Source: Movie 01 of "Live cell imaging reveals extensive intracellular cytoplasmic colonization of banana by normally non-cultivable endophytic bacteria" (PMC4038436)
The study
The authors use live light microscopy on fresh banana shoot tissue, cultured cells and protoplasts, with and without stains, to ask whether and where endophytic bacteria are present in the tissue.

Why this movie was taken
It is part of the basic bright-field description of fresh tissue. It should show a thin section (about 50-100 µm), cut by razor blade from the inner leaf sheath of a sucker of cultivar Grand Naine (AAA genome) and mounted in sterile water. No stain or fluorescent marker is described for this movie, so colours report no label. Single panel, ×100 objective (×1000 magnification), no scale bar. It is listed as an x-y-z-t scan, so the focus may be moved vertically during filming and objects may sharpen or blur for that reason. The printed clock runs from 00:00:00 to 00:00:32, read here as 32 s.

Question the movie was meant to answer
What can be seen inside the cells of a fresh, unfixed leaf-sheath section, and what, if anything, changes position over time?

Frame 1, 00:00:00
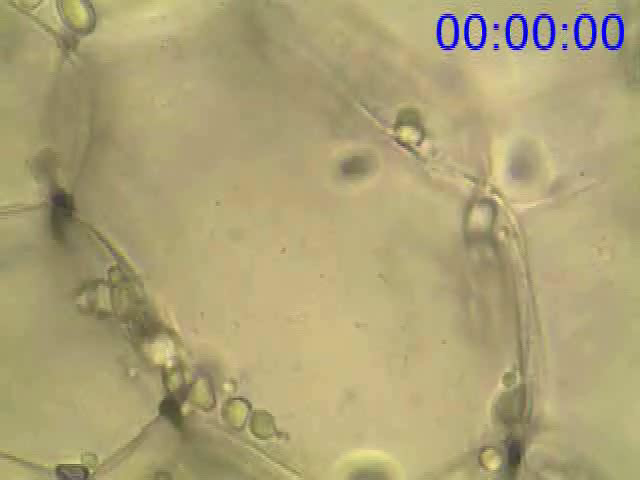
These are living parenchyma cells of the banana's inner leaf sheath, storage and support tissue in which a large central vacuole normally presses a thin layer of cytoplasm against the wall. In living plant cells, myosin motors running on actin filaments drag organelles through that layer, stirring the cell, while very small particles also jitter by Brownian motion. The movie asks which bodies inside fresh cells move and, within the wider study, whether any might be bacteria rather than organelles.

At the start, one large cell occupies most of the view, its wide, nearly empty interior fitting a vacuole. Its thin walls meet those of its neighbours at dark junctions, probably small intercellular spaces. Rounded, highly refractile bodies crowd along one side wall and sit singly along the opposite one; they are probably starch-filled plastids, although without a stain oil bodies or other inclusions remain possible. Blurred ovals are likely similar bodies at other depths. Much finer granules line the upper part of the opposite wall, where a thin strip of cytoplasm would lie; they could be mitochondria, small vesicles or bacteria, and their shape cannot decide. The walls look continuous here, but one frame cannot show whether the cytoplasm is streaming.

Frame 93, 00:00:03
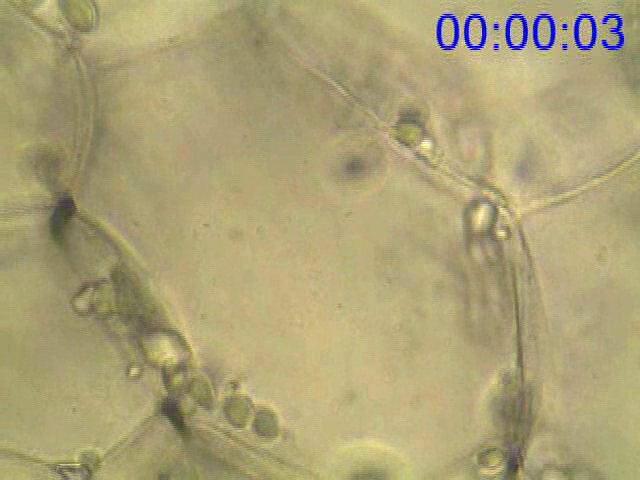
The large organelles stay anchored over these three seconds, with no sign of fast streaming carrying them along the wall. The paired rounded bodies near the lower-left junction, the crowded cluster above them and the single bodies on the opposite wall all keep their places and neighbours. They change from bright-centred to darker and more even while walls at other depths sharpen together, so this is refocusing, not a change in their contents. Their stillness suits heavy, probably starch-filled plastids held in thin peripheral cytoplasm, though three seconds is too short to exclude slow transport.

The fine specks in the vacuole-like interior do move. In the first second or so, when focus hardly changes, single specks can be followed: one short, dark rod swings to a steeper angle and wanders by less than its own length without going anywhere. That is how a small particle jitters by Brownian motion in still fluid, though a weakly motile or tethered bacterium could look similar. It may lie in the vacuole or the mounting water. The new depth also shows a neighbour's wall joining at the upper right, as expected of closely packed parenchyma cells.

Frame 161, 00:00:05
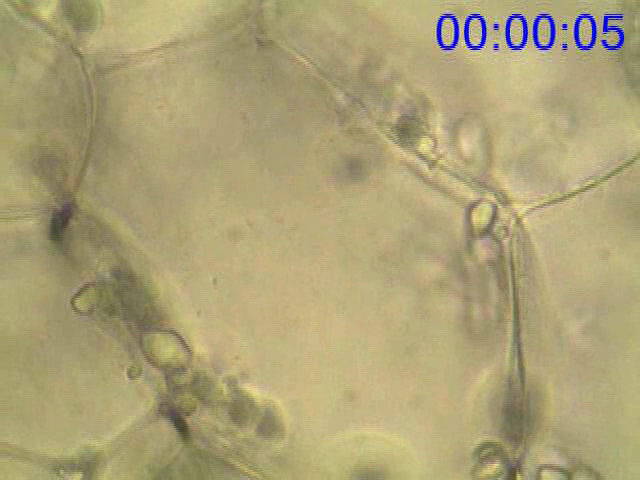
The large organelles still show no net transport: over about two seconds, the angular bodies, the small round one beside them and the pair near the lower-left junction all keep their places. The focus is moving again, so their changes in sharpness reveal depth rather than activity. The pair and the sloping wall beside the cluster blur as two angular bodies gain crisp outlines, so these organelles sit at different levels around the cell's thick, curved margin, as expected for cytoplasm wrapped around a vacuole.

The faceted outlines fit large starch grains, though crystals are possible. Some of the cluster lies on the neighbour's side of the wall, so the earlier impression that it all belonged to the central cell is doubtful.

A tiny granule against the pair changes outline but stays put; it could be jittering or simply defocusing. In the interior a short rod stays in view for more than a second, tips from upright to slanting and remains near its place. It therefore tumbles in place rather than streaming past or swimming away.

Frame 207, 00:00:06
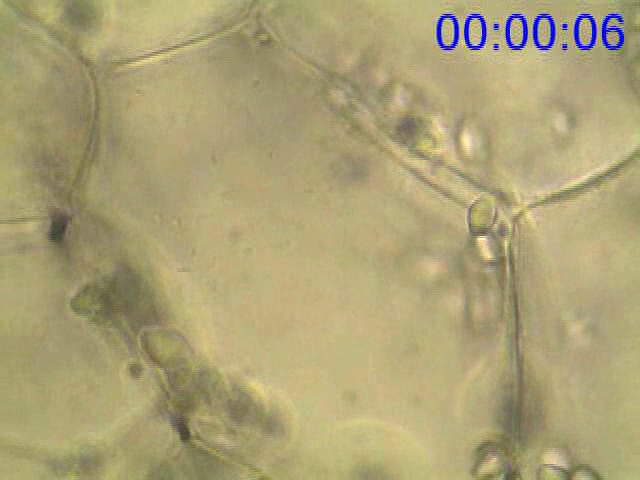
The cells' large inclusions still show no net transport over this roughly one-second interval; the focal plane is passing through a fixed arrangement. The two angular bodies beside the lower-left junction lose their crisp edges steadily, and the small round body near them darkens in place. Meanwhile, an elongated body below the right-hand junction and others in the upper-right neighbour become brighter and clearer. Such opposite, gradual changes fit organelles held at different depths in peripheral cytoplasm, most likely starch-bearing plastids, rather than bodies filling or emptying.

The boundary with the upper-right neighbour now resolves into two lines that diverge toward the junction. They may enclose a narrow intercellular space, or be one tilted wall seen at two levels. The oval body at their end therefore cannot be assigned confidently to either cell.

An oblong speck toward the left of the central cell's interior keeps its position through the interval while its long axis tips from upright to slanting, before it fades out of focus. Turning without travelling again suits Brownian jitter, with no sign of streaming or swimming.

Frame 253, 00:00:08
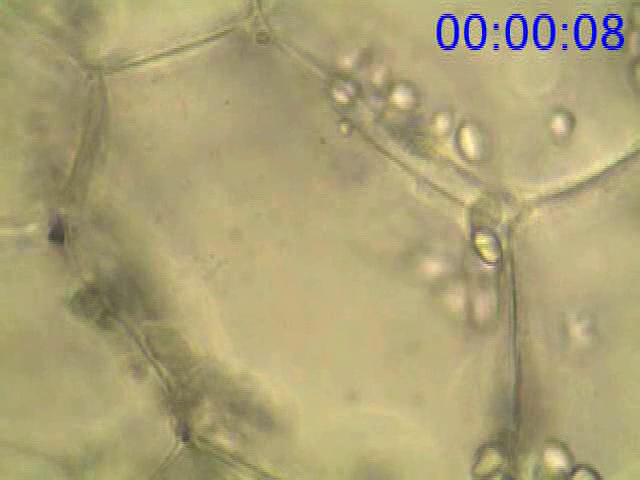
The large inclusions stay anchored through these two seconds, and the focus reaches another layer of the same fixed cytoplasm. Along the upper-right boundary, a group of rounded, refractile bodies emerges gradually in place, mostly on the neighbour's side. A smaller one appears against the central cell's side. Their smooth outlines and strong refraction fit starch grains of several sizes inside plastids, though the smallest could be an oil droplet.

Below the right-hand junction, the elongated body gains a crisp oval outline while the oval touching it fades, so the two are stacked at different depths rather than fusing or exchanging contents. On the opposite side, the angular bodies dissolve into haze as a thin wall sharpens between them, supporting the view that this cluster belongs to two cells.

The paired boundary lines now differ in sharpness, which slightly favours a tilted wall over an intercellular space. Fine interior specks go in and out of focus, but those that stay sharp for part of the interval only wobble about one place, so jitter continues and neither streaming nor bacterial swimming appears.

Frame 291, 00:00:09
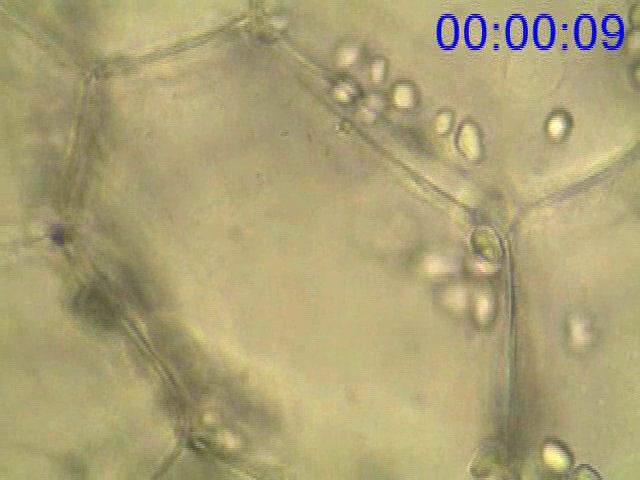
The cells keep their large organelles anchored as the focus reaches a deeper or shallower layer of the same peripheral cytoplasm. Along the upper-right boundary, the neighbour's group separates into at least six rounded to ovoid bodies of unequal size, each sharpening where it already lay. This size range fits plastids holding starch grains at different stages of growth, though that remains unstained inference.

In the central cell, the oval below the right-hand junction loses its bright centre gradually while several bodies beneath and inward from it brighten. They therefore form a stack reaching away from the side wall, probably in cytoplasm that curves over the cell's upper or lower face. The isolated body in the upper-right neighbour may occupy a similar layer or a cytoplasmic strand across the vacuole.

One of the paired boundary lines has largely faded while the other persists, again favouring a tilted wall over an intercellular space. One fine speck beneath the central cell's upper wall can be followed for more than a second as it wanders only slightly. The specks therefore jitter locally, with no streaming current and no directed swimming.

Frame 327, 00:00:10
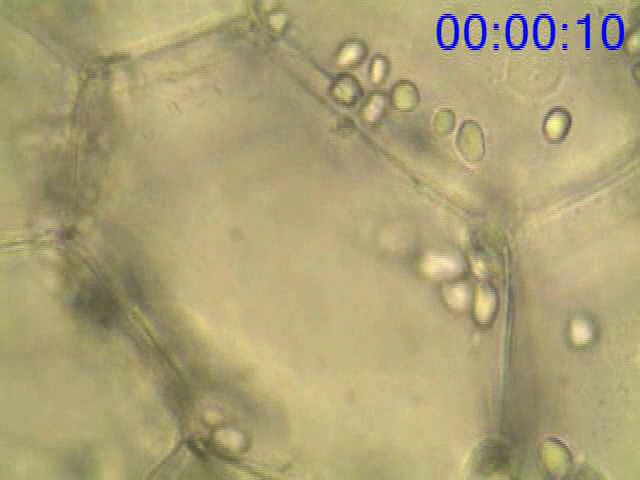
The cells keep their large organelles fixed for another second or so while the focus moves steadily through peripheral cytoplasm. In the upper-right neighbour, the larger ovoid bodies lose their bright centres and become evenly toned with thin, sharp edges. They look smooth and uniform inside, as expected of starch grains, though without a stain this is not proof. In the central cell, the oval below the right-hand junction dissolves as the bodies beneath it sharpen, confirming the stack at several depths. Two rounded bodies beside the lower-left junction also emerge in place.

A faint, thin-edged round outline, much wider than the starch-like bodies, persists in the upper-right neighbour; it could be a nucleus, but no nucleolus is clear.

A few short, dark, rod-like specks come into view beneath the central cell's upper wall and stay close to where they appear. They could be mitochondria, bacteria or particles in the mounting water; their shape cannot decide, and they show neither directed swimming nor streaming.

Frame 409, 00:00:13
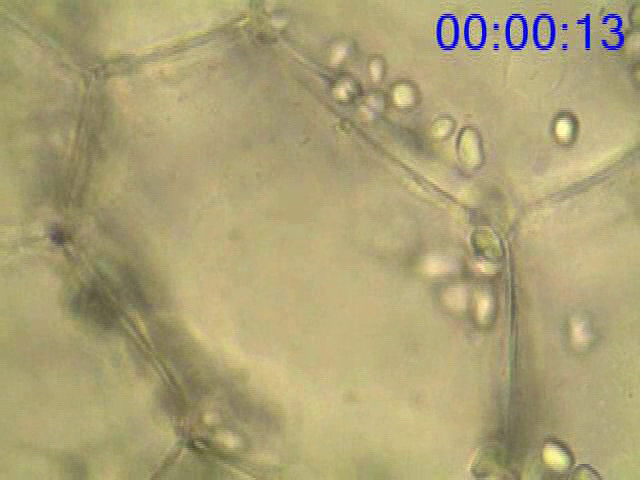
Several organelles in the upper-right neighbour move here for the first time. From about 11.3 to 12.3 s, while the focus is almost still, the outermost oval of its cluster glides about a third of its length along the wall, tipping slightly, and a slim body beside it shifts a little. The other bodies in the cluster and the wall stay put, so this is neither drift nor refocusing. At about 12.8 to 13.1 s, as the focus reverses, the isolated body swings from leaning to upright and steps away from the boundary by about a quarter of its width, while the small ovoid of the pair near the junction turns and both members sink slightly toward the wall. The slow glide fits plastids being dragged through cytoplasm, perhaps by myosin on actin; the later step coincides with the focus reversal, so a push through the coverslip could have caused it.

Meanwhile the ovoid bodies flatten to an even tone and regain bright centres by 13 s. Starch cannot dissolve and reform within a second, so this is refraction by dense bodies, probably starch grains.

Beneath the upper wall, one dark rod can be followed for over a second with the focus nearly steady: it drifts about its own length and turns by roughly 30 degrees. It could be a mitochondrion, a bacterium or a free particle; the motion is slow enough for Brownian jitter.

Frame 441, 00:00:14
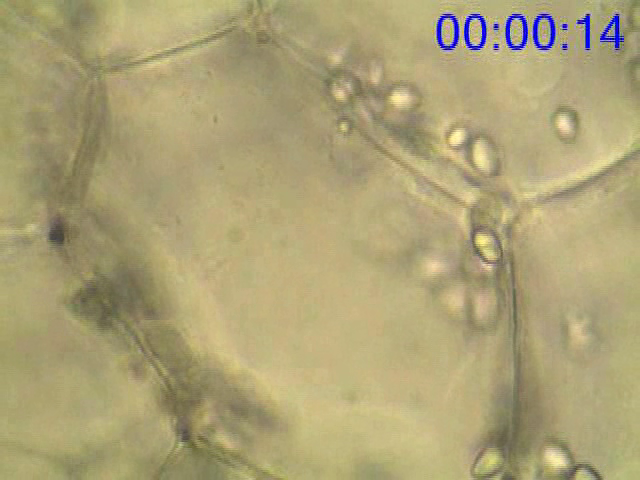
The pair of ovoid bodies in the upper-right neighbour makes a larger step. The two hold almost steady, then shift together between about 14.3 and 14.7 s, sliding along the boundary toward the junction by roughly a third of the larger body's length. Their spacing barely changes, while the isolated body in the same cell, the round body further up the wall and the walls themselves stay put, so stage drift cannot explain it. Focus changes too, but at about 8.5 s, when the movie passed through this same depth, both lay at their old places. They have therefore really moved and are not just seen at another level.

Probably both sit in one patch of cytoplasm that was tugged, perhaps by myosin pulling on actin or by a brief surge of streaming. A pulse of fluid pushed through the cell while focusing is the main alternative, and nothing here reports motor activity.

Elsewhere the cells only pass through focus: the oval below the junction gains a sharp rim and bright centre in place as the stack beneath it blurs. A short rod beneath the central cell's upper wall changes its tilt without travelling far. The wide, thin-edged outline reappears in the neighbour, still only a possible nucleus.

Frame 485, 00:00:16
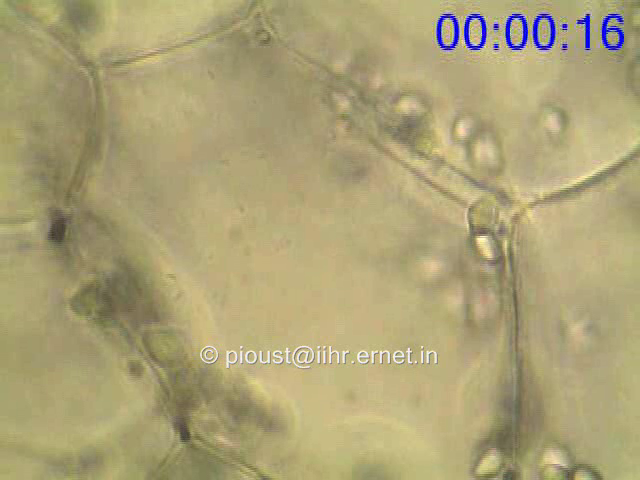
Several organelles in the upper-right neighbour jump again at about 14.9 s, all within a fraction of a second. The isolated body slides back toward the boundary by about a third of its width, the round body further up the wall and an angular one beyond it move the other way, toward the junction, and the pair edges away from the junction. The walls and a granule on the central cell's side stay put, and the bodies lie off the places they held at this depth seven seconds earlier, so neither stage drift nor refocusing explains it. My single tugged patch of cytoplasm now looks too simple. Bodies far apart moved at the same instant, broadly toward one another, as if the shared cytoplasm or fluid shifted as a whole. That fits a mechanical pulse, such as pressure through the coverslip, at least as well as separate actin-myosin pulls. They then nearly hold their new places.

Afterwards the focus moves steadily through the fixed central cell. Faceted bodies along the left-hand boundary regain outlines, and a dull, rounded one sharpens against the bright oval below the right-hand junction. Both lines of the upper-right boundary are now clear together near that junction, which weakens the tilted-wall reading and revives a narrow intercellular space. Fine interior specks turn and jitter near their places without streaming.

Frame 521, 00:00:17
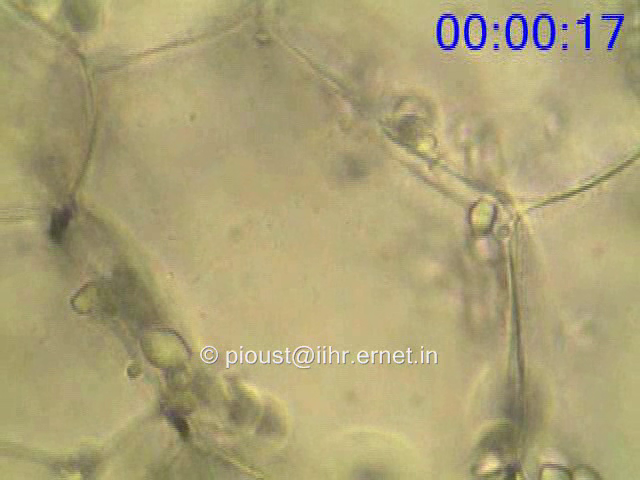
The displaced organelles make no further clear step in this interval: the pair and the isolated body in the upper-right neighbour fade almost where they stopped. Their shifts were therefore brief displacements, not the start of sustained streaming, though blur now hides small movements. Focus moves considerably here without displacing them, so focusing does not always push them; a sudden pulse through the coverslip remains possible.

Beside the lower-right junction, one of two stacked bodies now overhangs its partner toward the central cell, whereas at the same depth about 11 s earlier it lay almost over it. It has therefore slid by up to half its width while out of focus, so movement of large organelles is not confined to the upper-right neighbour. The lower body has kept its place.

The stack below the right-hand junction separates by depth. The upper oval gains a complete dark rim as the bright body under it dims, and a tiny round body emerges beside them against the wall, perhaps a small plastid or oil droplet. The paired boundary lines meet near the neighbour's cluster while both stay visible, modestly favouring a wedge-shaped intercellular space. Fine specks still turn and jitter locally, with no directed travel.

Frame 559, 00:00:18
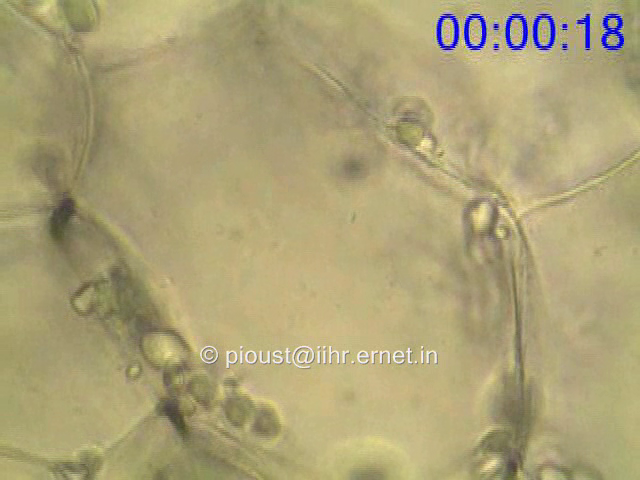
The cells hold their large organelles in place while the focus reaches a crowded patch of peripheral cytoplasm, with no further jump like those in the upper-right neighbour. Beside the lower-left junction, a hazy mass resolves steadily into a row of separate rounded bodies, each sharpening where it already lay. Their smooth outlines and graded sizes suit plastids with starch grains of different sizes, although this remains unstained inference. A tiny dark granule emerges against the outer pair and stays there; it could be a small organelle or a bacterium.

The small round body across the left-hand boundary turns from dark to bright-centred in place, again showing refraction rather than changed contents. In the upper-right neighbour, a rounded body gains a clear rim beside a small bright one. The paired boundary lines there are again unequal in sharpness, so wall tilt and an intercellular space both remain possible. Interior specks can be followed for up to a second or more and only wobble about their places, so they neither stream nor swim across the cell.

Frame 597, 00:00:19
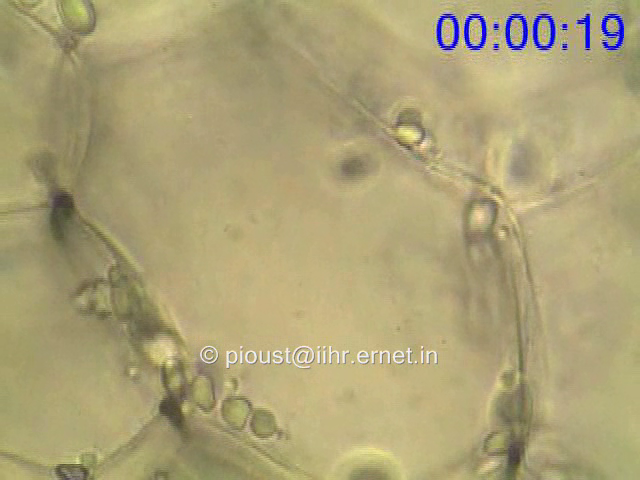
The cells hold their large organelles in place for another second as the focus moves steadily through the peripheral cytoplasm, with no repeat of the earlier jumps. Beside the lower-left junction, the row gains thin, complete rims and clearer interiors without changing order or spacing. Its members are smooth and ovoid to rounded, which suits separate starch-bearing plastids. The large oval next to them blurs into a bright patch, so it lies at another level, while a narrow body emerges against the wall above it.

Beside the lower-right junction, the body that had slid upward sharpens clear of its partner, against the junction. At the same depth near 3 s it lay farther from the junction, over the lower body, so its new place has lasted.

The tiny granule beside the row turns bright-centred where it sat. It is therefore a small refractile body, which makes an oil droplet or small starch grain more likely than the bacterium I allowed, though not certain. Another speck appears at the outermost body's edge and remains unidentified.

In the upper-right neighbour, two touching bodies take opposite contrast, one brightening as the other darkens, as stacked bodies would. Fine interior specks jitter near their places, with no streaming or swimming.

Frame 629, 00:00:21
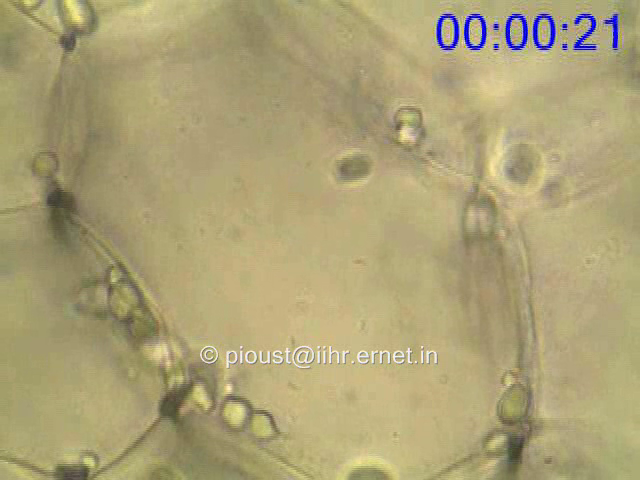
The cells still hold their large organelles in place, with no further jump, as the focus moves steadily into another layer of cytoplasm. Along the left-hand boundary, a dim mass resolves into a chain of rounded bodies on the neighbour's side, pressed against the wall. Like the row beside the lower-left junction, they fit starch-bearing plastids held in thin peripheral cytoplasm.

In that row, the centres brighten in place, but the innermost body now looks tapered and angular, so my description of all its members as smooth ovoids was too broad. Banana fruit starch includes irregular, elongated and round grains [PMC9370678], and similar variety in the leaf sheath could explain this.

The oval isolated from the central cell's walls also sharpens without drifting. It probably lies in cytoplasm over the cell's upper or lower face, or in a strand crossing the vacuole.

Several cell corners stay very dark, perhaps because gas-filled intercellular spaces scatter light. Faint granules in the right-hand neighbour remain unidentified. A short interior rod turns about its place as it passes through focus, but no speck streams or swims.

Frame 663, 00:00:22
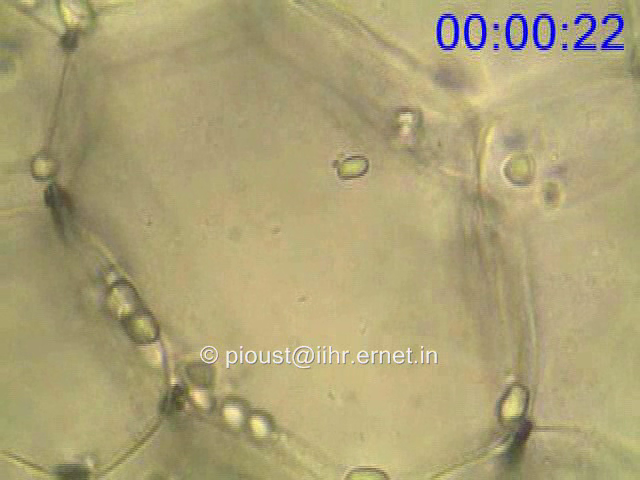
The cells hold their large organelles in place for another second, with no further jump, as the focus crosses to the next layer of cytoplasm. The oval isolated from the central cell's walls gains a complete dark rim and bright centre without drifting, and a tiny granule resolves against its end. The pairing suits a starch-bearing plastid with a small plastid, mitochondrion or oil droplet beside it, though a bacterium cannot be excluded.

In the right-hand neighbour, a broad, haloed disc narrows steadily to a compact refractile body, probably another starch grain. Defocus had enlarged it, so the wide round outline I offered earlier as a possible nucleus is now less convincing. A smaller body and a tiny granule beside it also sharpen in place.

Beside the lower-left junction, the row blurs as an angular body emerges above it, adding depth to that crowded patch. A short rod in the central interior stays close to one place for most of the interval, shifting and tilting by less than its own length. It jitters, as a small particle does by Brownian motion, and shows neither streaming nor directed swimming.

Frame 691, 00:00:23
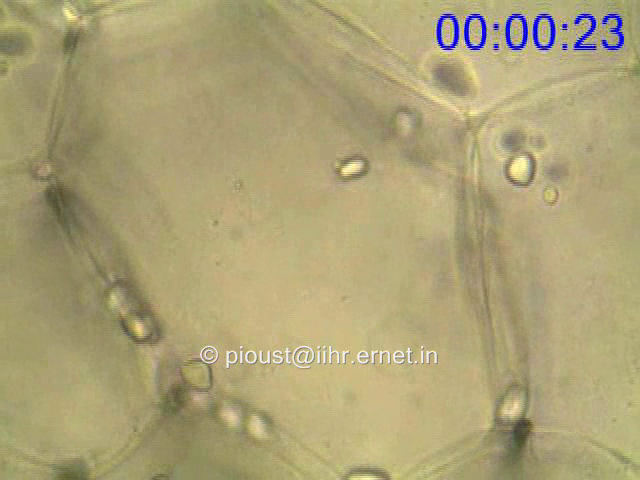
The cells keep their large organelles in place for another second, with no new jump, while the focus reaches the level where three cells meet at the upper right. In the right-hand neighbour, the compact body gains a complete dark rim and bright centre and proves slightly angular, like the irregular starch grains known from banana fruit. The smaller body below it turns from dark to pale in place, while two or three dim companions remain blurred. They probably form one loose group of starch-bearing plastids spread through depth, in cytoplasm over the cell's face or in a strand.

The curved wall between the two right-hand neighbours sharpens and meets the central cell's boundary at a narrow, bright corner. Unlike the very dark corners elsewhere, this one shows no sign of a large gas-filled space at this level.

The tiny granule remains against the isolated oval, so the two are probably held together. Some interior specks at this level are round and sharpen where they lie, moving very little, so they may be attached to the cell's face rather than free.

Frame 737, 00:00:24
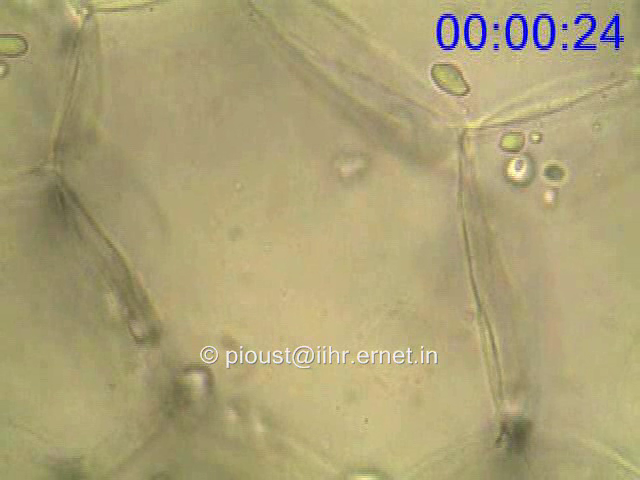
The cells still hold their large organelles in place, while the focus reaches the layer where the right-hand neighbour's dim companions lie. Two of them, and the tapered body in the upper-right neighbour, change steadily from dark haze to evenly toned bodies with thin rims, while a third darkens and sharpens. Their fixed spacing supports the loose group proposed earlier, held in one patch of cytoplasm and probably made of starch-bearing plastids of very different sizes. The compact body develops a small dark spot inside its bright centre; this could be the hilum, the point where a starch grain begins to grow, but it appears as the body defocuses, so refraction is at least as likely.

The isolated oval fades in place, so it occupies another level. The upper-right boundary sharpens farther into the central cell, favouring a slanting wall over a space there. A tiny dark granule near the three-cell corner appears and fades without travelling; it remains unidentified. No specks show traceable streaming or swimming.

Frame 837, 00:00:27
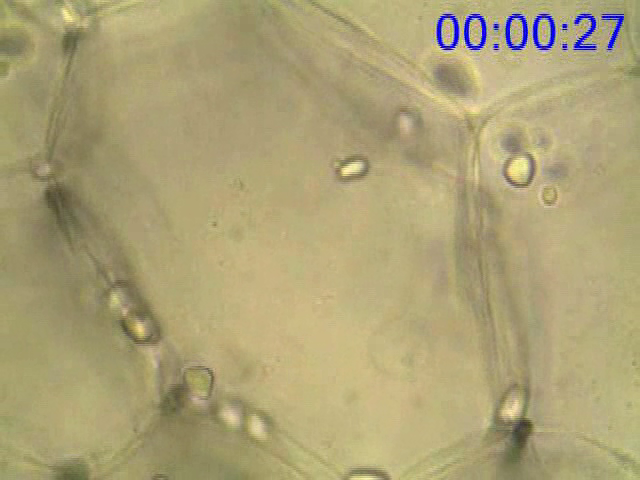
The cells' large organelles hold their places and neighbours through another focus reversal, with no new jump. Until about 25 s the right-hand neighbour's compact body blurs as the body above it brightens. Then the focus returns, the compact body regains its rim, and its companions darken and dissolve. Their steady spacing again fits starch-bearing plastids held in one patch of cytoplasm.

The compact body's dark inner spot disappears, returns at about 26 s and vanishes again as the body sharpens. It therefore depends on focal depth, making refraction more likely than the hilum I allowed.

The isolated oval re-forms with the tiny granule still against its end, strengthening the case that they are held together. The bodies along the left-hand boundary and the angular one beside the lower-left junction also reappear in place.

A faint, wide ring in the central cell could be a nucleus or an out-of-focus particle; no nucleolus is clear. Two or three round specks in the interior return close to where they lay at the same depth about four seconds earlier. They are therefore held, probably in cytoplasm over the cell's face or stuck to the section, unlike the rods that jitter at other depths. None streams or swims.

